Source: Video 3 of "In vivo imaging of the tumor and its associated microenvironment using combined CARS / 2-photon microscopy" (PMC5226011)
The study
The authors combine CARS, a label-free method that makes contrast from the vibrations of chemical bonds, with 2-photon fluorescence and second harmonic generation, to image mouse tumours and the tissue around them. The tumours are grown from a GFP-expressing mouse squamous cell carcinoma (SCC) line.

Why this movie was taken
The text does not cite this video and its caption is only a file name. From its place in the series and the frames, it is most likely one of the time-lapses of blood flow in SCC tumours, filmed in live mice through a dorsal skinfold window. Green should be the GFP-labelled cancer cells; grey is most likely the CARS signal, which in the blood-flow work was tuned to 2,930 cm−1 (CH3 stretch, protein rich) and comes from unlabelled cells and tissue. Single panel, 40 frames, 512 by 512 pixels; frame interval, scale and depth are not given. Breathing and other mouse movement can cause flickering artefacts across parts of the image.

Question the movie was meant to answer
Can movement of blood be seen in tumour tissue without a label, and what does it look like beside the cancer cells?

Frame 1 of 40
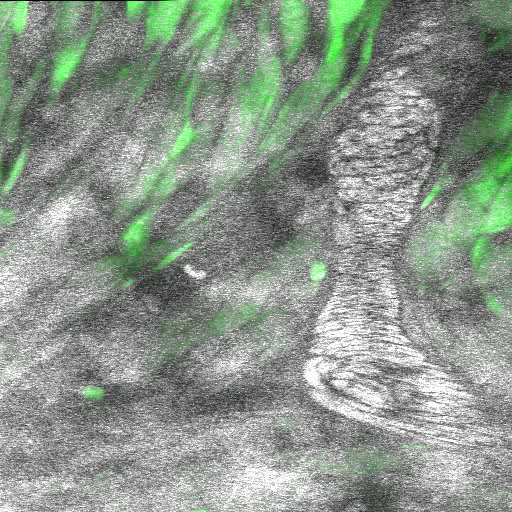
A blood vessel is most likely perfusing this squamous cell carcinoma, carrying red cells past the GFP-labelled cancer cells it helps supply. Red cells are packed with haemoglobin, so a protein-tuned CH3 signal should show them without dye, while collagen and unlabelled host cells would contribute to the surrounding grey matrix. The experiment asks whether blood movement can be followed this way inside living tumour tissue.

The vessel appears open and filled, because fine, dense striations occupy its lumen while the tissue outside lacks them. In the straight segment they lie across the vessel, so the red cells are probably moving while the laser scans line by line and are squashed along the flow, losing their true disc shape. Line-scan work in brain vessels shows that a red cell looks shorter when scanned against its motion and longer when scanned along it [PMC6610068]; cells that outrun the scan could look short too. The striations curve around a sharp bend at the lower end, as expected if the column follows the wall. One frame cannot give direction or speed.

The vessel narrows to a waist between two wider segments, and uneven calibre of this kind is common in tumour vessels, though a tilted optical section could exaggerate it. Many cancer cells are elongated and lie in parallel, suggesting alignment along matrix fibres or invasion tracks. A rounded GFP-positive cell sits just outside the waist, but no clear GFP-positive cell lies in the lumen.

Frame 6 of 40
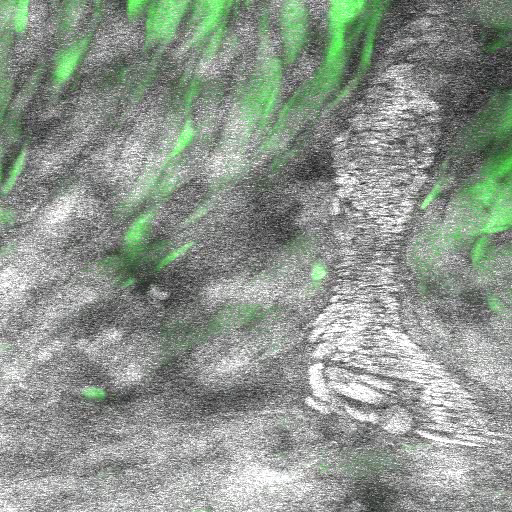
The vessel is carrying moving blood: the striations inside its lumen rearrange in every frame, while the GFP-labelled cancer cells and vessel outline hold nearly still, so tissue movement is an unlikely cause. In the straight segment, red cells still appear only as thin streaks, and the pattern changes too completely between frames to give a direction.

A round, pale cell has arrived on the outer wall of the bend by frame 6. Red-cell streaks still run through its place at frame 5, so it came in with the blood or entered the plane within one frame. It is smooth, evenly round and paler than the red cells beside it, so it is more likely a leukocyte than a red cell, although no marker confirms this.

Around it, flow probably slows along the outer wall. The smooth red-cell rim there breaks up by frame 4, and by frame 6 it contains separate plump bodies, most likely red cells slow enough to keep more of their shape during the scan.

Away from this vessel, a small unlabelled body creeps past the elongated cancer cells by about half its own length per frame, changing from curved to rounded, with other pale bodies appearing ahead of it. It is probably a blood cell in a slow, narrow capillary, though a migrating host cell remains possible.

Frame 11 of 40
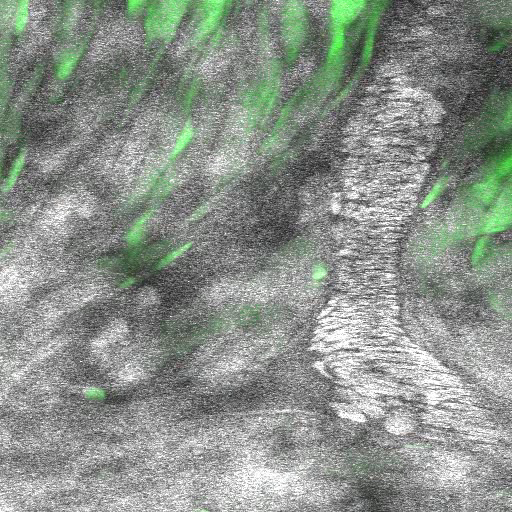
A cell is almost holding its place against the outer wall of the bend while blood streams past it. From frame 6 to 11 the round body slips only about a tenth of its diameter, as the neighbouring streaks reorganise. A red cell merely slowed by the bend should have moved on or deformed, so this is more likely an adherent leukocyte; it also looks plumper than the nearby red cells. Low shear on the outside of a bend would favour such arrest, although without a leukocyte marker its identity is a guess. A fainter round outline of similar size has stayed beside it inside the lumen since frame 1. It could be a second cell stuck to the roof or floor of the vessel, or the slow core of the turning stream.

Along the wall leading to the arrested cell, flow stays slow but unsteady. Red cells form a smooth curved rim at frame 7, separate into thick elongated bodies by frame 9, then leave only shorter fragments at frame 11. Pulsatile flow, changing cell packing or partial obstruction by the arrested cell could explain this; recirculation is not demonstrated.

The small unlabelled body near the cancer cells stops creeping after frame 7. From frame 8 a larger, paler, rounder body holds the same spot, so either the creeper has rounded up and lodged or it has been lost beside a cell already resting there. The cancer cells show no clear migration.

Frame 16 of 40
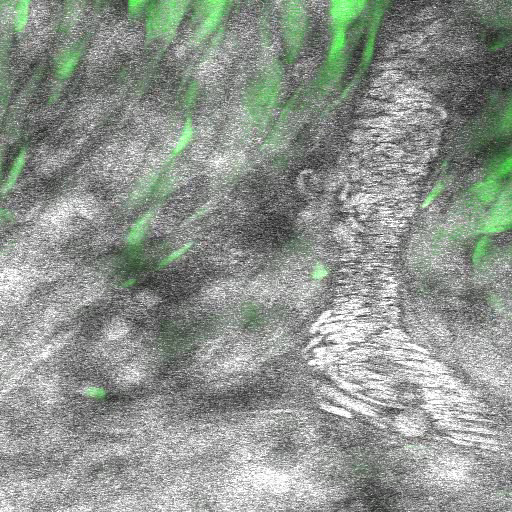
The round cell at the bend is creeping along the vessel wall, and its pace is rising. From frame 11 to 16 it moves about a third of its own diameter toward the lower limb, nearly three times as far as in the previous five frames, with its largest step at the end, while the neighbouring cancer cells stay put. Such slow travel beside fast-changing red-cell streaks suggests a leukocyte crawling on endothelium or being dragged as its adhesion loosens; freely rolling cells usually cover far more ground. If it is being dragged, blood runs from the straight segment into that limb, but crawling neutrophils can move against flow [PMC10503216].

Red cells along the outer bend stretch into long, thick arcs by frame 14, then separate into parallel bodies by frame 16, so flow there remains slower and variable. The wall layer leading to the round cell is sparser than at frame 7, as if the cell hinders it.

Above the waist, a bright body that had sat at the vessel's edge since frame 2 is displaced by frame 16. Small bodies appear successively farther out from frame 14, and by frame 16 a curved one lies just outside the main column. These are probably red cells leaving through a slow side branch, if they are the same cells from frame to frame. A pale round body inside the edge just above the waist is clearer from about frame 14 and may be another adherent cell.

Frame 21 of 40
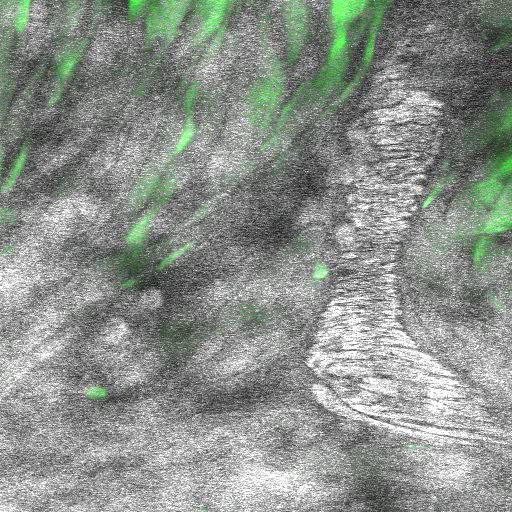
The round cell at the bend has let go of the wall, or at least left this plane. It sits there at frame 16 but is gone by frame 17, and red-cell streaks run through its place. After creeping only a fraction of its diameter per frame, with steps that were lengthening, so sudden a loss suggests that its adhesion failed and the flow swept it away. Its exit was not caught, so flow direction remains open. A continuous red-cell file lines the whole outer wall in the very next frame, which fits the cell having partly held back that layer, although one episode cannot prove it.

Red cells on the outer bend then alternate between long continuous files hugging the wall (frames 17, 19 and 21) and shorter, broken groups (frames 18 and 20). Heartbeat-driven speed changes or uneven cell packing could cause this; without the frame interval, neither can be chosen.

A second round cell holds its place just inside the vessel edge above the waist through this interval, while red-cell streaks reorganise beside it. It is probably another adherent leukocyte. The curved body beside the upper segment has gone by frame 17, but small bodies keep appearing along that edge, consistent with intermittent side-branch traffic. Near the elongated cancer cells, a small round unlabelled body becomes clearer but barely moves, so it may be lodged or resident in the tissue.

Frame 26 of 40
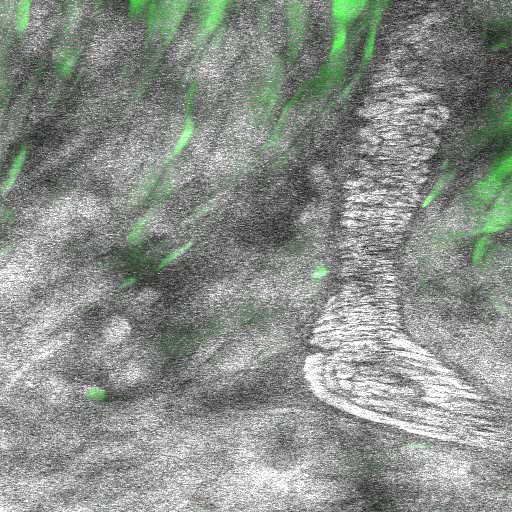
Red cells along the outer wall of the bend remain a slow, unsteady layer beside the faster main stream. They form a long curved file at frame 22, break into a few short, plump bodies at frame 23, and then make long arcs again, merging into a thick, smooth rim by frame 26. This return supports fluctuating speed or cell packing rather than a clot, which should persist or grow. Arc length is not a measure of cell length, because cells moving with the scan are stretched. The nested curves inside the bend could reflect slow turning flow, but do not prove recirculation.

A bright, curved body appears in the tissue beside the bend only at frame 22, probably one or two red cells crossing the plane in a narrow capillary.

No new round cell replaces the one lost from the bend, and the one just above the waist fades after frame 22. Several cancer cells and the small unlabelled body near them also dim without clear displacement, while a second unlabelled body just beyond it stays bright. That unequal change is more likely a focal shift than migration, although bleaching may add to the loss of GFP.

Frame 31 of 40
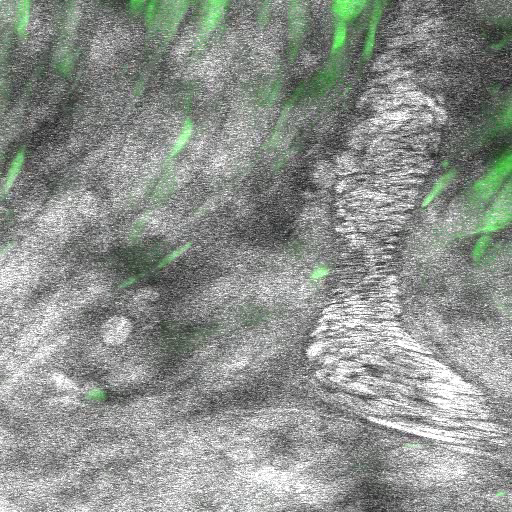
Blood keeps moving through the vessel, but the slow red-cell layer on the outside of the bend is thinning. The thick rim of frame 26 narrows at frame 27, breaks into a few plump, hooked bodies at frame 28, and has not re-formed at the bend by frame 31. A paler, streaky band lies along the outer wall there, while a bright file persists farther down the limb. This band is probably plasma-rich, with few red cells; a slight change of focal plane could look similar. Its quick clearing again argues against a clot.

One side of the waist, next to the rounded GFP-positive cell, is also darkening, while the other side keeps its bright stream. Uneven cell packing could do this briefly; the optical section meeting the vessel wall is another explanation.

Beside the upper segment, a rounded body stays at nearly the same place from about frame 27, briefly capped by a bright curved body at frame 29. The rounded body may be a held leukocyte, while a small body farther from the vessel at frame 30 suggests that the cap was a red cell passing outward.

Near the cancer cells, the small unlabelled body that had been dimming fades further, whereas its brighter neighbour stays sharp and in place, and more cancer cells dim. The section therefore seems to be drifting through the tissue. A new unlabelled body also becomes clear beside a small GFP-positive cell.

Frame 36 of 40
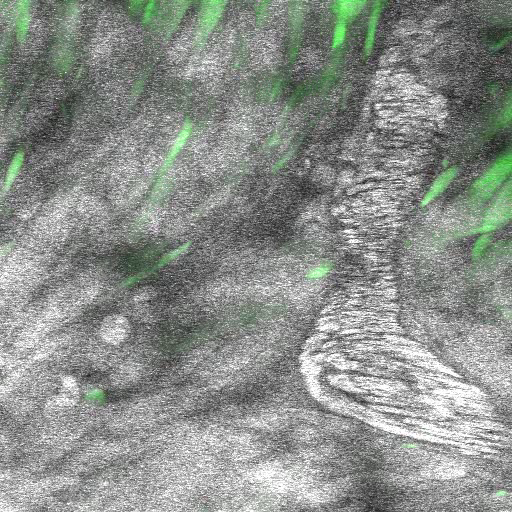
Red cells have refilled the slow layer on the outside of the bend, so the thinning by frame 31 was temporary. A plump bright body, probably a few packed red cells, appears against the outer wall at frame 32 and is smaller at frame 33. A continuous file lines the wall by frame 34, splits at frame 35 and is thick and smooth again at frame 36. These reversals from one frame to the next are too quick for the slow focal drift seen in the tissue, so uneven delivery or speed of red cells explains them better. Inside the bend, the streaks form nested hairpin curves at frames 34 and 36, which fits blood turning the corner but still does not show an eddy.

The dark patch at the waist has lasted and deepened, confining the bright stream to the other side. Uneven packing should have cleared by now. The rounded GFP-positive cell beside it becomes longer, and an elongated cancer cell across the vessel brightens, so drift of the section into the vessel wall is the likeliest cause; a bulge of the wall or an attached unlabelled cell is possible.

Beside the upper segment, the rounded body stays put while smaller ones come and go, strengthening the case for a held cell, possibly a leukocyte.

Next to a small GFP-positive cell, an unlabelled body gradually changes from slanted to upright with little net travel. It could be slow blood cells in a capillary or a host cell changing shape.

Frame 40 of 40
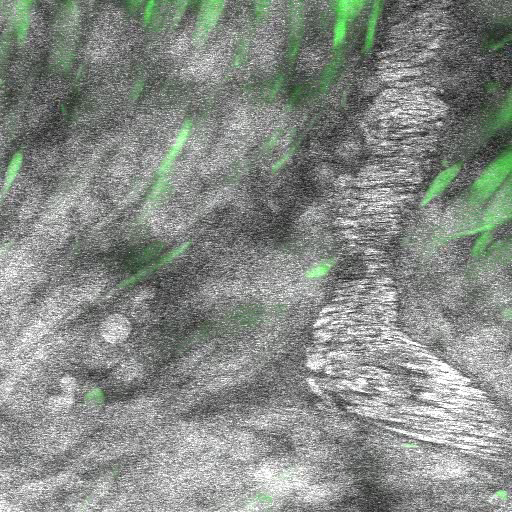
Red cells on the outside of the bend are again breaking from a continuous file into separate pieces while the main stream keeps moving. The thick rim of frame 36 splits at the corner by frame 37 and becomes nested arcs with a long file down the limb at frame 38. Short, plump bodies follow at frame 39, then a sparse, broken edge at frame 40. This repeated filling and thinning fits uneven red-cell delivery or fluctuating speed, without a lasting clot at the bend.

Beside the upper segment, a small cup-shaped body appears in darker tissue at frame 37, lies farther from the vessel at frame 38 and farther still, paler, at frame 39. It is probably a red cell in a small side capillary, moving away from the vessel. Bodies at frames 14 to 16 and at frames 29 and 30 also lay farther out in later frames, so this branch probably drains blood from the vessel, although no single cell was followed continuously.

The dark patch at the waist is now deepest, and the adjoining GFP-positive cell longest, with one end at its margin. Both changes have built up gradually, as focal drift would produce.

The bright round unlabelled body near the cancer cells stays put, favouring a lodged or resident cell. Label-free contrast therefore reveals blood moving past nearly stationary cancer cells, with hints of direction but no measure of speed.

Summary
A tumour vessel carries red cells past GFP-labelled carcinoma cells; no frame interval is given, so times are frame numbers. In every frame, red cells fill the straight segment as fine streaks lying across the vessel, probably because they move during the line scan, and the pattern rearranges between frames.

At the sharp bend, red cells on the outer wall seem slower and keep more of their shape. That layer fills and thins repeatedly: broken at frame 11, continuous files at frame 21, a thick rim at frame 26, thin at frame 31, thick again at frame 36 and broken at frame 40. Fluctuating speed or uneven red-cell delivery could cause this; a lasting clot would not.

A round, probable leukocyte arrived at the bend between frames 5 and 6, slipped about a tenth of its diameter by frame 11 and a further third by frame 16, and was gone at frame 17. The wall layer leading to it was depleted from about frame 10 to 16 and continuous at frame 17. Another round cell held its place above the waist, most clearly in frames 14 to 22, and one stayed beside the upper segment from about frame 27. One side of the waist darkened from about frame 27 and stayed dark. The cancer cells showed no clear migration; some dimmed while others brightened, so focal drift is likely, perhaps with bleaching.

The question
Yes for movement, partly for flow. Blood movement is visible without a dye: the streaks inside the vessel change between frames while its outline and the nearby cancer cells hold nearly still, as comparison of frames 1, 11, 21, 31 and 40 shows. Blood appears as dense, compressed striations in the main stream and as plumper bodies or files along the outer bend (frames 6, 11, 21 and 36), beside elongated, nearly stationary GFP-positive cells. Speed cannot be measured, because the pattern changes too completely between frames and no interval or scale is given. Direction is only hinted at: the round cell slid from the bend into the lower limb, and slow wall cells look stretched there, as expected if they move with the scan, should it advance that way [scan effect: PMC6610068]. Small bodies beside the upper segment moved away from the vessel, as in a draining branch. Identifying the contrast as red cells rests on known chemistry and vessel context.

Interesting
1. A round cell crept along the bend with lengthening steps, then vanished between frames 16 and 17. Two related movies with clocks run at about 1.7 seconds per frame and a third at 3.3; at such intervals the cell stayed roughly 20 to 40 seconds and moved at crawling rather than rolling pace. Failing adhesion under flow is moderately likely; loss of focus remains possible. The return of a continuous wall file at once suggests that a single adherent cell can thin the red-cell layer before it. Test with labelled anti-CD45 or Ly6G, faster imaging and integrin or selectin blockade.

2. Several round bodies lingered at or beside the vessel: at the bend, above the waist and beside the upper segment, where the edge of the red-cell column has retreated by frame 40. Leukocytes may be collecting along this wall. Low confidence, since focal drift could mimic the retreat. Test with a plasma dye, endothelial label and z-stacks.

3. The rounded GFP-positive cell outside the waist first shrinks, then is elongated by frame 40, with one end beside the dark waist patch. It could be extending toward the vessel, possibly an early step in intravasation, but the patch and an elongated cancer cell across the vessel change over the same frames, so a tilted cell drifting through focus is more likely. Test with longer, drift-corrected volumes and endothelial labelling.

